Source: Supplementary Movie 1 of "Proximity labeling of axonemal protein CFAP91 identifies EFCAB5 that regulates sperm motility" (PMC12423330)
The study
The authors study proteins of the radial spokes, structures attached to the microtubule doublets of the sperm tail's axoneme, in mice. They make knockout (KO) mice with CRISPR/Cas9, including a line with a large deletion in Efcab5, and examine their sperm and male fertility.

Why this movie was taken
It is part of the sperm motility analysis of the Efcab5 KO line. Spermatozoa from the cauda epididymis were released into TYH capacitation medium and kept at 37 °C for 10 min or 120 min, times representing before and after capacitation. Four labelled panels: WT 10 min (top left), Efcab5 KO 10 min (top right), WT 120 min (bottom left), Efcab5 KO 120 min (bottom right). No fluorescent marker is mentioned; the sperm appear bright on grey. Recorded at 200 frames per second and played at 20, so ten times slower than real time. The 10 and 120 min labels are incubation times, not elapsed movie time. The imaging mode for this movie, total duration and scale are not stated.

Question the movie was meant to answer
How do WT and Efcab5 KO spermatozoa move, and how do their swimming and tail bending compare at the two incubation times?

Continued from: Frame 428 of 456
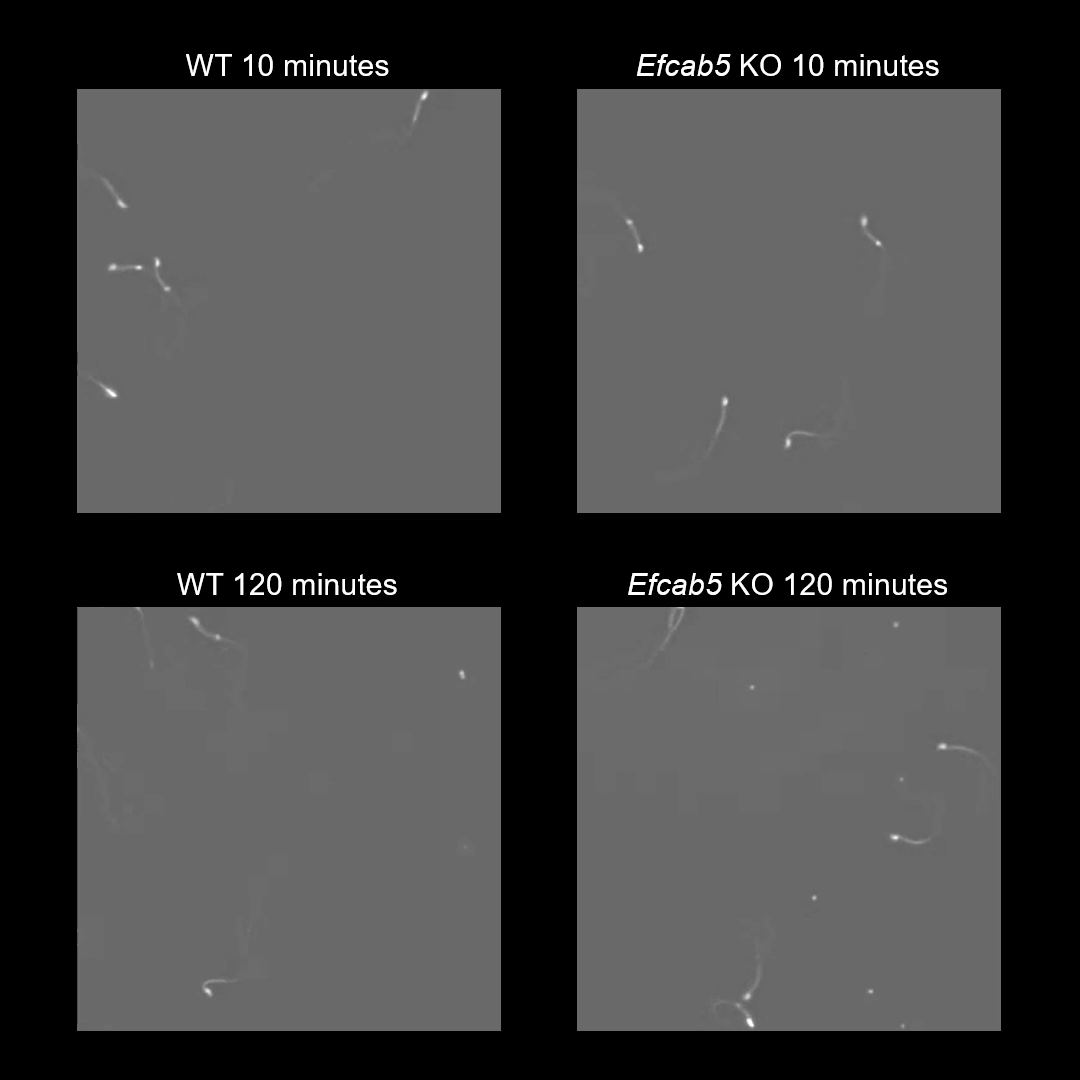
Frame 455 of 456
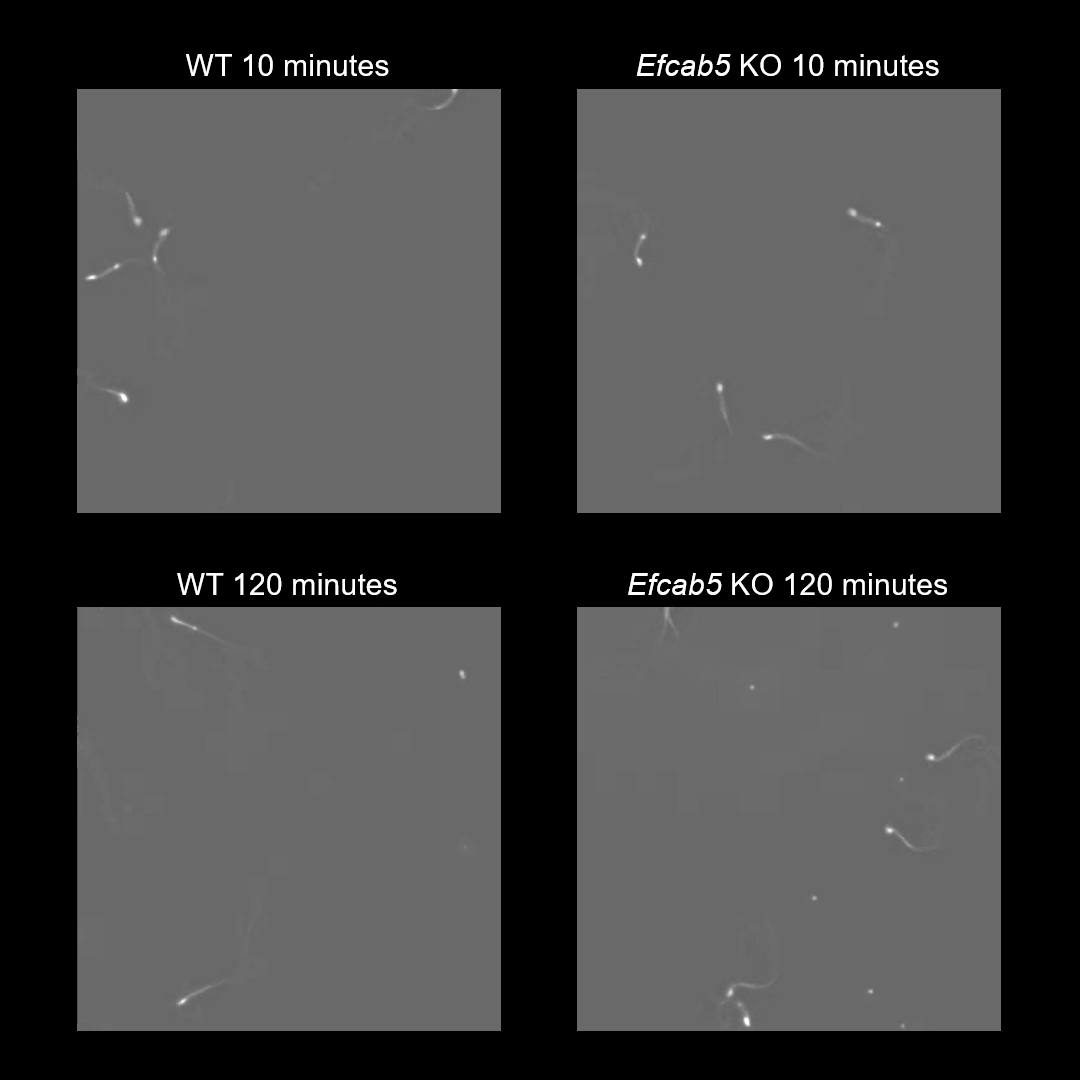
KO and WT sperm end the movie on different paths. At 10 minutes, the two WT cells in view throughout have crossed much of the field on nearly straight average courses, while KO cells have swept 300° or more round circles. At 120 minutes, the two KO cells near the edge have gone about one and a half times round, one in each sense. Over this last 0.09 s, each KO cell still bends mainly to one side and its head keeps much the same look, as expected of sperm that beat asymmetrically and do not roll.

At 120 minutes, the lowest WT cell loses its hook within about 20 ms and re-curves mildly the same way, gaining ground slowly. The uppermost arches for about 30 ms, then straightens.

The edge-most KO cell repeats its bend in about 55–60 ms (17–18 Hz) and ends S-shaped. The caught cell still beats, and the newcomer beside it bends sharply, perhaps hindered by contact. Efcab5 loss thus leaves beating intact, but these KO sperm do not make the straight progress of WT; tracking of many more cells would be needed to generalise.

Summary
Dynein slides microtubule doublets, tethering turns sliding into bending, and radial spokes help decide which dyneins act when. The movie covers about 1.5 s of real time, because about every third stored image is a repeat. WT and Efcab5 KO sperm beat throughout. At 10 minutes both cycled at roughly 15–30 Hz. At 120 minutes KO cells kept a regular 16–20 Hz, while WT cells bent irregularly and more slowly, often near 9–13 Hz in projection, with deep one-sided bends held for up to about 0.18 s, compatible with hyperactivation.

The strongest difference is the path. At 10 minutes, WT cells followed for 0.9 s or more swim on nearly straight average courses, with yaw; every freely swimming KO cell in clear view curves steadily. Three stay in view throughout and sweep 300–440°. At 120 minutes, three KO cells circle more tightly, about once per second, and a joined KO pair also curves. One bright KO cell swims in, becomes caught by the head at about 0.8 s and goes on beating.

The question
Largely answered by eye and by tracking these few cells. Efcab5 is not needed for motility or for beat rate, but KO sperm circle where WT sperm progress (compare frames 1, 120, 216, 334 and 455). Each KO midpiece bends mainly to one side, and that side matches its direction of circling; WT bends are balanced between sides. Average-path speed in KO at 10 minutes is about 70% of freely swimming WT. After incubation, KO bends become slower but not clearly deeper, and the long, deep hooks are seen only in WT (frames 1–57, 245–295, 345–386), so the hyperactivated pattern may be incomplete in KO. The WT cells at 120 minutes wander but still travel. Few cells, no scale and faint distal tails limit this.

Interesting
1. KO sperm probably do not roll. WT heads alternate between broad, dim and narrow, bright views, with about three times the brightness flicker of KO heads, which keep one look. In mouse sperm, rolling averages an asymmetric beat into a straight path, and non-rolling cells circle either way depending on which face is up [PMC4354980]; KO cells here circle in both senses. Since rolling goes with out-of-plane tail excursions [PMC6023239], Efcab5 may help make the beat non-planar. The circling is clear; the cause is inferred, and stronger beat asymmetry or surface trapping is the alternative. Test: 3D imaging of many cells, away from the surface.

2. WT hooks at 120 minutes sometimes relax and rebuild on the same side (frame 313). Quick swaps of side may be rolls rather than dynein switching, so projected dwells should not be read directly as dynein states. Confidence is moderate. Test: trace curvature in tethered cells while scoring head face.

3. One KO cell at 10 minutes spends a spell with shallower, less one-sided bends and turns more slowly then (frames 313–358), supporting bend asymmetry as the steering cause. It is one cell. Test: correlate mean curvature with turning rate in both genotypes.

